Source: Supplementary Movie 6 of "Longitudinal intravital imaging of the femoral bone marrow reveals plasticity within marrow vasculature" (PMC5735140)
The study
The authors fix an implant carrying a thin gradient-index (GRIN) lens to the mouse femur, so that the same region deep in the bone marrow can be imaged by two-photon microscopy in the living animal, repeatedly over weeks to months.

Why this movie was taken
It is one of two sessions in the same mouse, this one at day 30 after implantation, using a single GRIN lens glued into the implant (circular field of view about 280 µm across). The mouse is CD19:tdRFP: cells of the B lineage, from late pro-B cells through to plasma cells, express a red fluorescent protein, shown here in green. Quantum dots injected intravenously before imaging label the blood vessels, shown in red. Other cells are unlabelled. Single panel, 3D view. Stacks were typically about 70 µm deep, taken every 30 s; the printed clock, read as min:s, runs from 0:00 to 29:30. Scale bar 50 µm; grid squares 20 µm.

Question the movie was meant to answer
What can be seen of the B-lineage cells and the blood vessels in the deep femoral marrow through the implant, and how do they behave over about half an hour?

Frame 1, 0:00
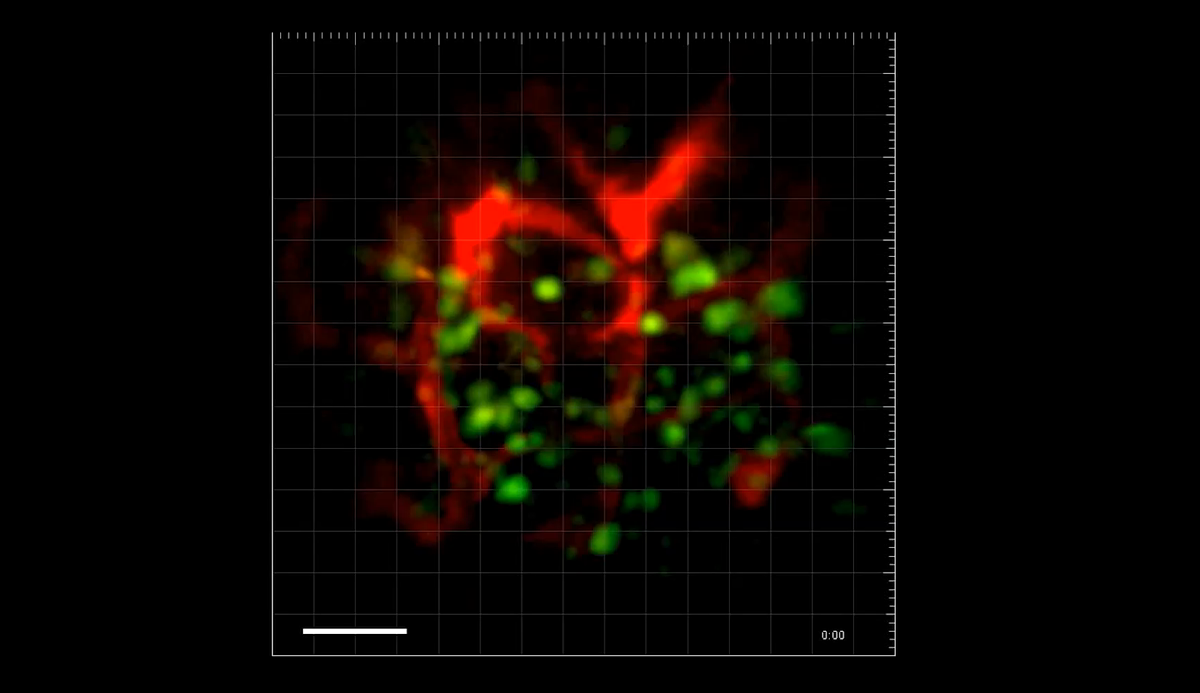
The marrow here is a perfused vascular bed threaded through densely packed blood-forming tissue, and thirty days after the implant was fixed it carries blood close to the lens. Quantum dots fill connected vessels roughly 10 to 20 µm wide that branch and loop around islands of parenchyma tens of micrometres across. Their width and looping suggest sinusoids, the thin-walled vessels through which marrow cells pass into the blood, though a plasma label alone cannot identify vessel type. The dark islands are not empty: unlabelled haematopoietic and stromal cells and perhaps fat occupy them.

The tdRFP cells lie mostly outside the vessels, some singly and others in loose clusters, several apparently against vessel walls; overlap in depth could mimic some of that contact. They range from about 8 µm to more than 15 µm, which fits a mixed lineage. In marrow generally, developing B cells depend on stromal CXCL12 and IL-7, immature B cells leave through sinusoids, and plasma cells settle in survival niches. The larger, brighter cells are possibly plasma cells, but tdRFP does not report stage.

One frame cannot show motility. The next half hour will test which cells stay in place, which crawl, whether any enter or leave vessels, and whether the vessels hold their shape.

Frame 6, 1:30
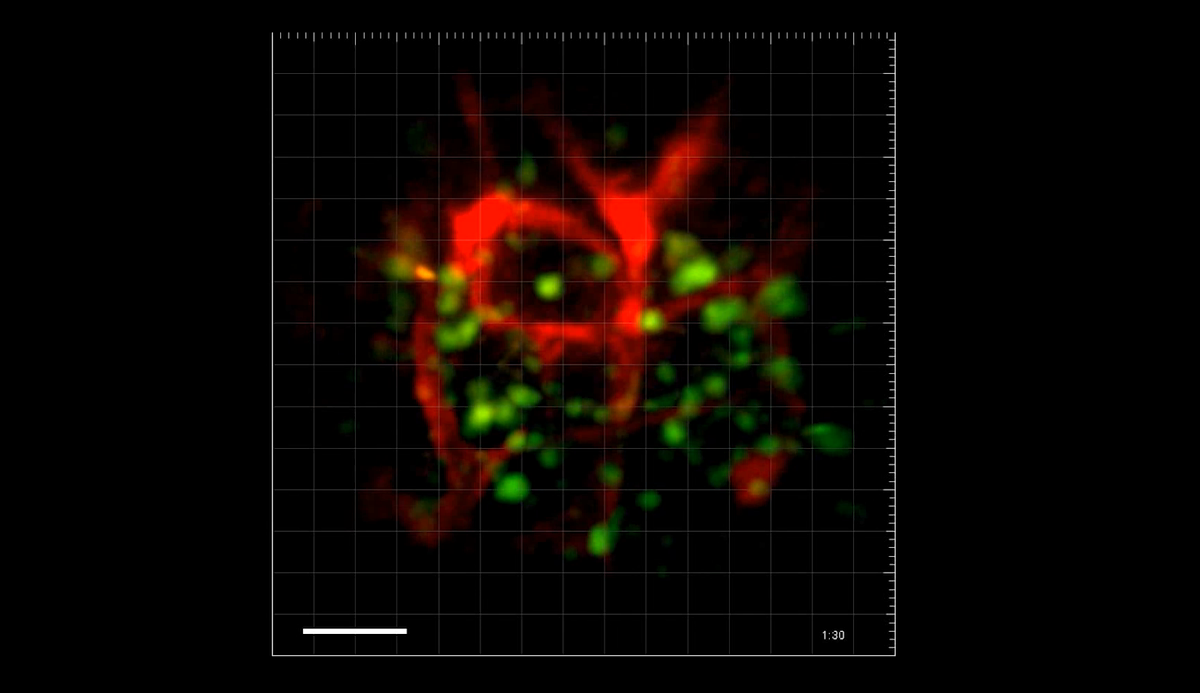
Blood label redistributes through the sinusoid-like network while most B-lineage cells hold their places. Below the central loop, quantum dots push along a straight cross-connection from its left end, advancing about 12 µm per 30 seconds, and by 1:30 they fill most of it, with the right end still faint. That is roughly 0.4 µm/s, far below the 0.1–0.3 mm/s of red cells measured in calvarial sinusoids (PMC7156750), so the front probably follows packed blood cells being slowly displaced. The narrow link beneath the bright junction fills too, and a narrow branch appears above the loop at 1:30 as the wide oblique limb dims. New vessels do not form in 90 seconds, so flow has probably shifted among existing channels.

Of two small tdRFP cells near the lower edge of the field, one stretches by 0:30, spans about 20 µm between its neighbour and a larger cell at 1:00, and by 1:30 has drawn up beside the larger cell. It covers roughly 12 µm, about 8 µm/min, in the manner of an amoeboid cell squeezing through a gap. The central round cell and the larger cells barely move, as expected of cells retained by stroma or matrix, though 90 seconds cannot establish residence.

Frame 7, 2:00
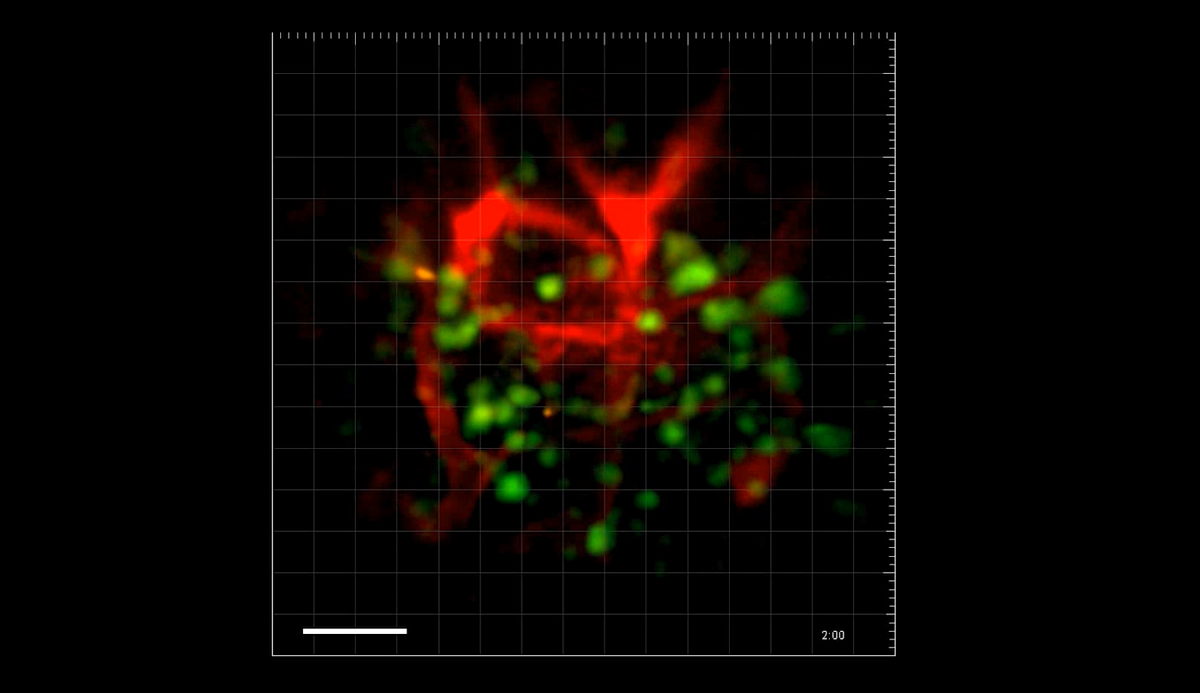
The vessel network keeps its layout while the blood label within it shifts again. In the cross-connection below the central loop, quantum dots now reach the right-hand limb in a continuous bright band. Over the same 30 seconds, the junction beside the round tdRFP cell and the loop's left side dim, while the limb just below that junction hardly changes. Such mixed changes suit uneven flow, probably with blood cells displacing labelled plasma, better than vessel remodelling. A haze of label also rises below the loop and inside it, where it outlines dark, cell-sized gaps. Dots leaking between unlabelled marrow cells would look like this, but a labelled vessel lying above or below, or a small depth change, could also produce it.

Nearly all B-lineage cells stay within a micrometre or two, including the one at the dimming junction, so nothing suggests that blood flow is carrying it away. The small cell that crossed toward the larger cell near the lower edge remains beside it as a short spur, so its crawl has ended, at least for now, in contact or overlap with that cell. A speck about 4 µm across, bright in both channels, appears below the loop; autofluorescent debris is as plausible as a cell fragment.

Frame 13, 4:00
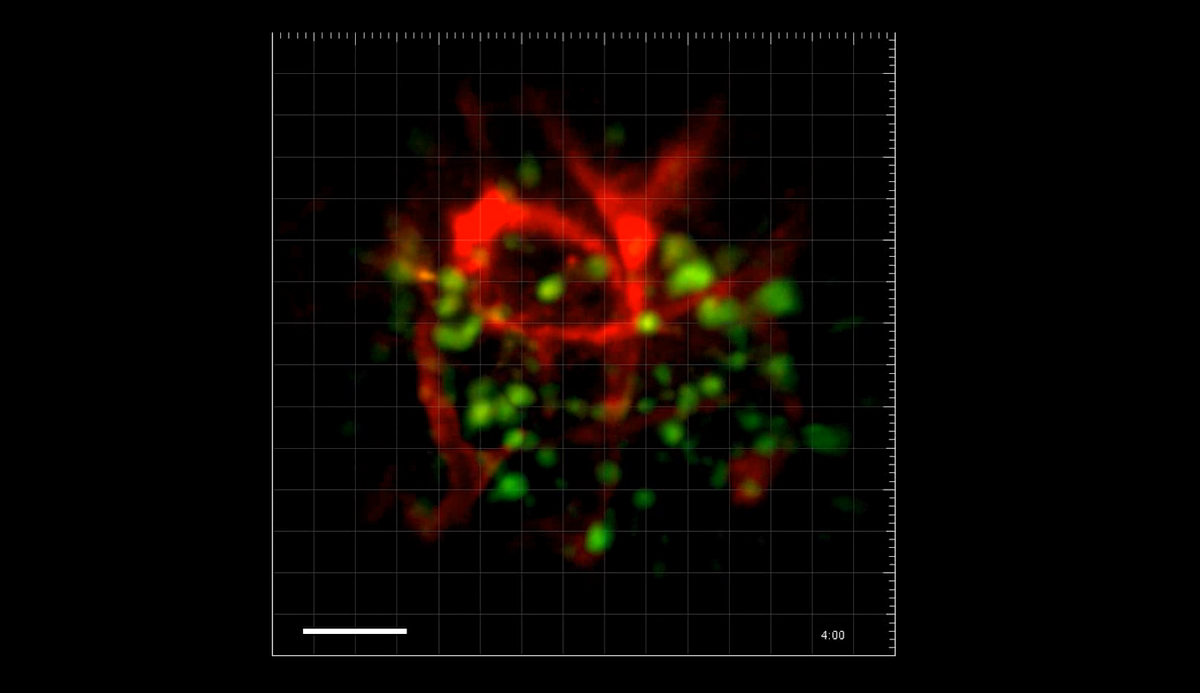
Blood label keeps shifting through an otherwise stable vessel network, and the loop is now outlined more continuously. Quantum dots fill the right-hand limb from the upper junction down to the round tdRFP cell, where it meets the lower cross-connection, and the branch running right from there brightens. Meanwhile the wide oblique limb dims and the labelled part of the upper junction narrows. Changing plasma and blood-cell content in existing channels explains this more easily than remodelling, though small depth changes may contribute. The haze beneath the loop has largely faded, but label inside the loop lingers well above its starting level, and a small spot of label alone appears there at 2:30 and stays. Slow leakage, perhaps with uptake by a phagocyte, would fit the inside of the loop; an out-of-focus vessel remains possible.

Inside the loop, the central B-lineage cell goes from round to oval by 2:30 and stays so without travelling. It may be probing its surroundings or pressed by unlabelled neighbours; rotation is also possible. Most other tdRFP cells shift by only a few micrometres, and none visibly enters a vessel. The speck bright in both channels disappears and returns before vanishing again, so it cannot be read as a migrating cell.

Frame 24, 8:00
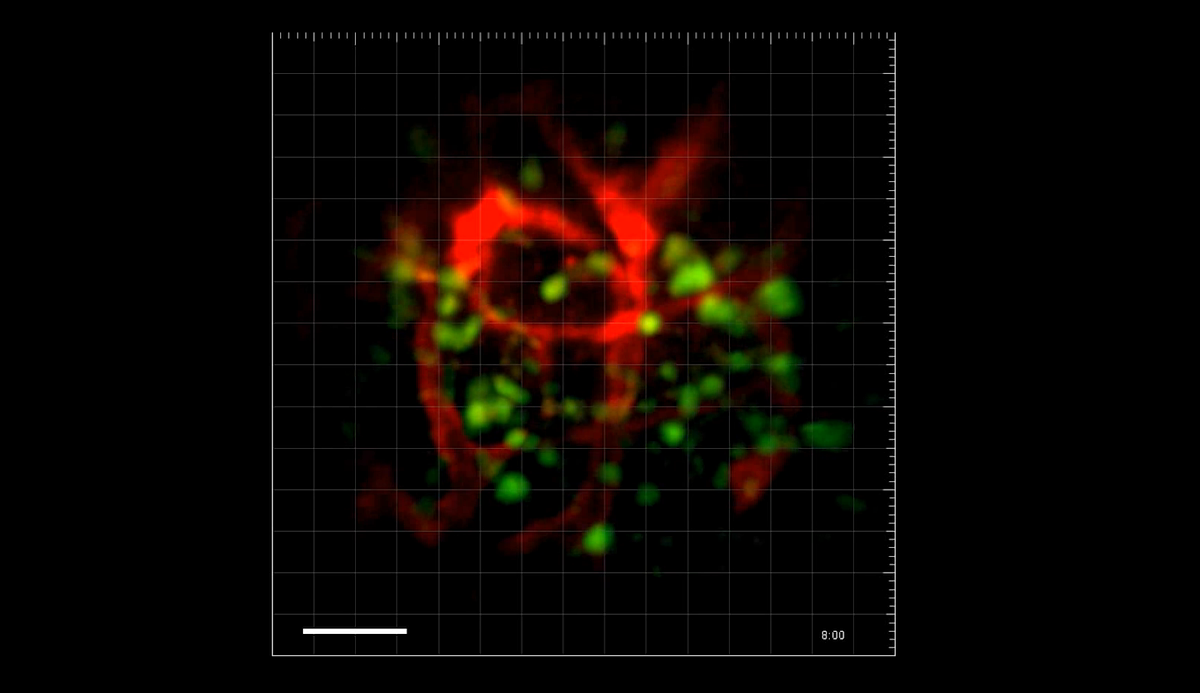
Plasma supply keeps changing across the bed, now reaching deeper or more peripheral branches. By 8:00, quantum dots trace a curved vessel past the lowest bright tdRFP cell, where only fragments showed at 4:00; it fills in gradually, becoming visible by 7:00. The loop's lower right corner widens by 6:00 and stays broad, while its upper arc loses continuity with the right limb. Lasting but opposite changes favour redistributed flow or local blood-cell packing, though a small depth shift could contribute.

One B-lineage cell in the cluster below and left of the loop elongates between 5:30 and 6:00, reaching roughly 15 µm, and remains stretched at 8:00. It shifts only about 5 µm, so it is probably polarising or squeezing between neighbours rather than migrating far; overlapping cells could mimic this. The central cell changes outline without leaving, and the junction cell stays round and fixed despite changing label beside it, strengthening the case for local retention. No B-lineage cell visibly enters the blood.

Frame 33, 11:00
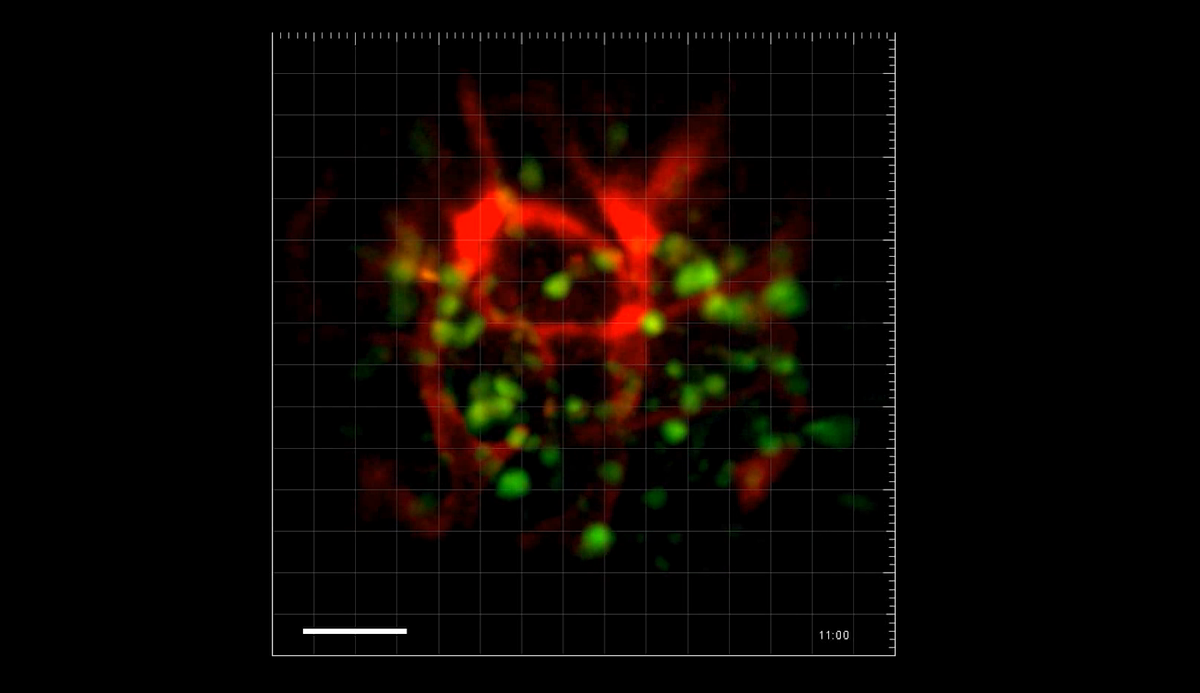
Blood plasma returns to a branch that had lost it, showing that perfusion here can switch within half a minute. The narrow, straight vessel running about 50 µm outward from the loop's upper left junction, first labelled at 1:30, faded to almost nothing by 10:00 and fills again between 10:30 and 11:00. Growth could not do this, so an existing channel has probably reopened to flow or been cleared of packed blood cells; the whole field slips sideways by 1–2 µm at about this time, so a depth shift could contribute. The loop's upper arc regains its link to the right limb by 9:00, whereas the curved vessel near the lowest bright tdRFP cell fades again, so its filling was not lasting. The lower right corner thins by 9:30 and refills by 11:00.

The stretched B-lineage cell in the lower left cluster rounds up without leaving, and the central cell lengthens, then shortens. Just inside the upper arc, a faint tdRFP cell closes on another at the upper left junction and meets it by about 10:00, shifting 3–4 µm, probably by slow crawling. The pale cell to the right of the upper right junction pushes out a point toward the vessel from 10:30.

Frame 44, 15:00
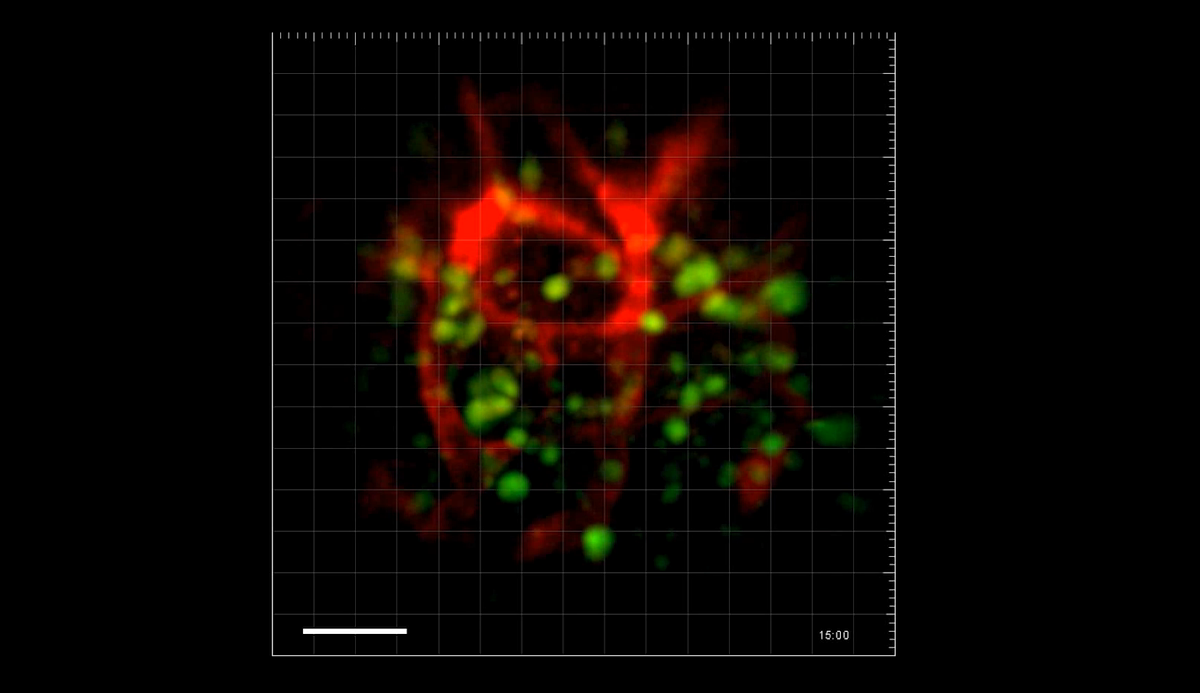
Two B-lineage cells now appear to crawl through or beside the parenchyma of the loop, the best sign of local migration since the opening minutes. A small one begins as a faint tdRFP body against the left wall, separates by 13:00 and ends about 8 µm farther in, averaging roughly 2 µm/min. This fits amoeboid movement along stroma, but rising from another depth could add to the apparent motion. The other, which lay just inside the upper arc, comes to overlie the vessel by 12:00 and then creeps about 5 µm along it. Flowing blood would probably have swept away a free cell, so it is likely adherent or outside the lumen. The central and junction cells stay put, while the pale cell right of the upper right junction extends to the vessel edge by 15:00.

The narrow branch that refilled at 11:00 remains filled, which weakens a brief depth shift and favours lasting perfusion. A second branch, from the upper right junction, can again be traced farther outward. A short segment beneath the lower left cluster brightens between 13:00 and 14:30. Quantum dots refill a segment beside the lowest bright cell by 13:00, while the upper arc thins and the right limb fills more evenly, consistent with continuing redistribution.

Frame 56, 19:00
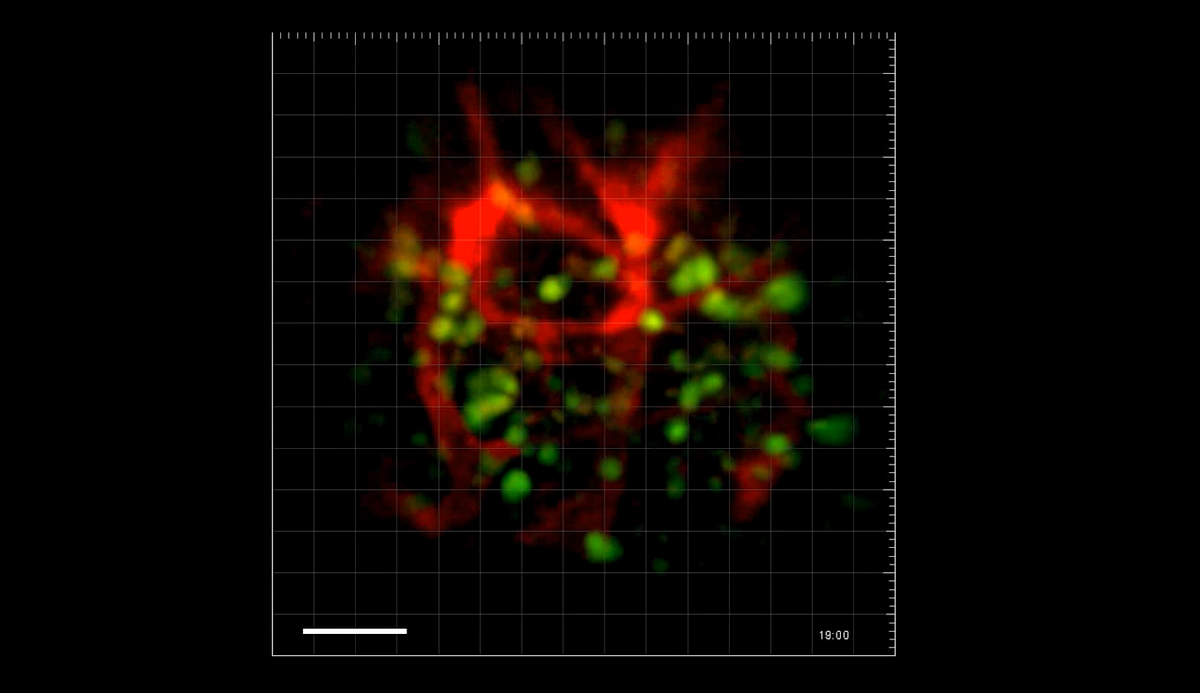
A B-lineage cell moves onto the upper right junction from the parenchyma beside it. The point that the pale tdRFP cell had pushed toward the vessel becomes a dim, elongated body over the wall by 16:00–17:00, separates by 18:30 and rounds up over the vessel by 19:00. It travels about 10–13 µm in four minutes, roughly 3 µm/min. This fits a cell crawling to a sinusoid, and could be a step toward entering the blood, but projection cannot show whether it lies inside the lumen. A hidden second cell sliding out from behind the first would look the same. Since it lingers, it is not free-flowing.

The lowest bright B-lineage cell, round at 15:00, becomes two-lobed from about 16:00 while its centre shifts 3–4 µm. It is probably polarising, although a second cell appearing beside it is possible. The small cell inside the loop stops advancing and fades by 19:00, perhaps by changing depth. The central cell shows a dim second lobe, either a protrusion or a neighbour behind it.

Plasma keeps redistributing through the fixed network. The wide oblique limb dims after 16:00, the right part of the arc and the middle of the right limb weaken, and the long left vessel fills toward the lower curved segment. The narrow upper left branch stays perfused.

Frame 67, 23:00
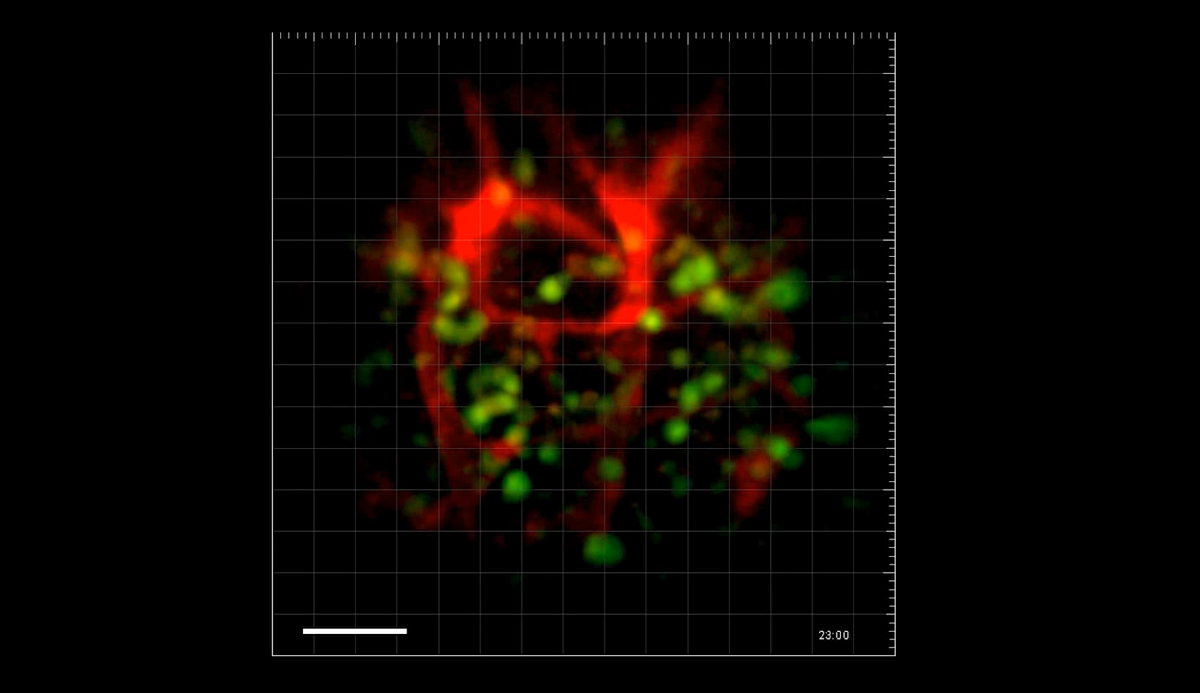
B-lineage cells are rearranging locally while the vessel network holds. On the upper arc, the tdRFP cell that had come to lie over the vessel dims from 21:00 and slips back toward the arc's inner edge, where it remains as a faint body, while its neighbour at the junction stays. It probably shifted in depth or moved off the vessel rather than being swept away; entry into blood cannot be shown. The cell over the upper right junction holds its place there.

Left of the loop, two adjacent tdRFP lobes join again into a continuous crescent by 23:00, and a dim centre opens within the cluster below from 22:00. They may be bending around unlabelled neighbours, though overlapping cells could look the same. The two lobes of the lowest bright cell merge into a dimmer, broader oval of about 15 by 11 µm, so the cell has spread or another lies beside it.

The narrow upper left branch loses much of its label at 21:00 and regains it by 22:00, a flicker that suits blood cells passing or briefly plugging the lumen. Plasma refills the middle of the right limb, while the lower left curved vessel fades, continuing the redistribution. The central and junction cells remain anchored.

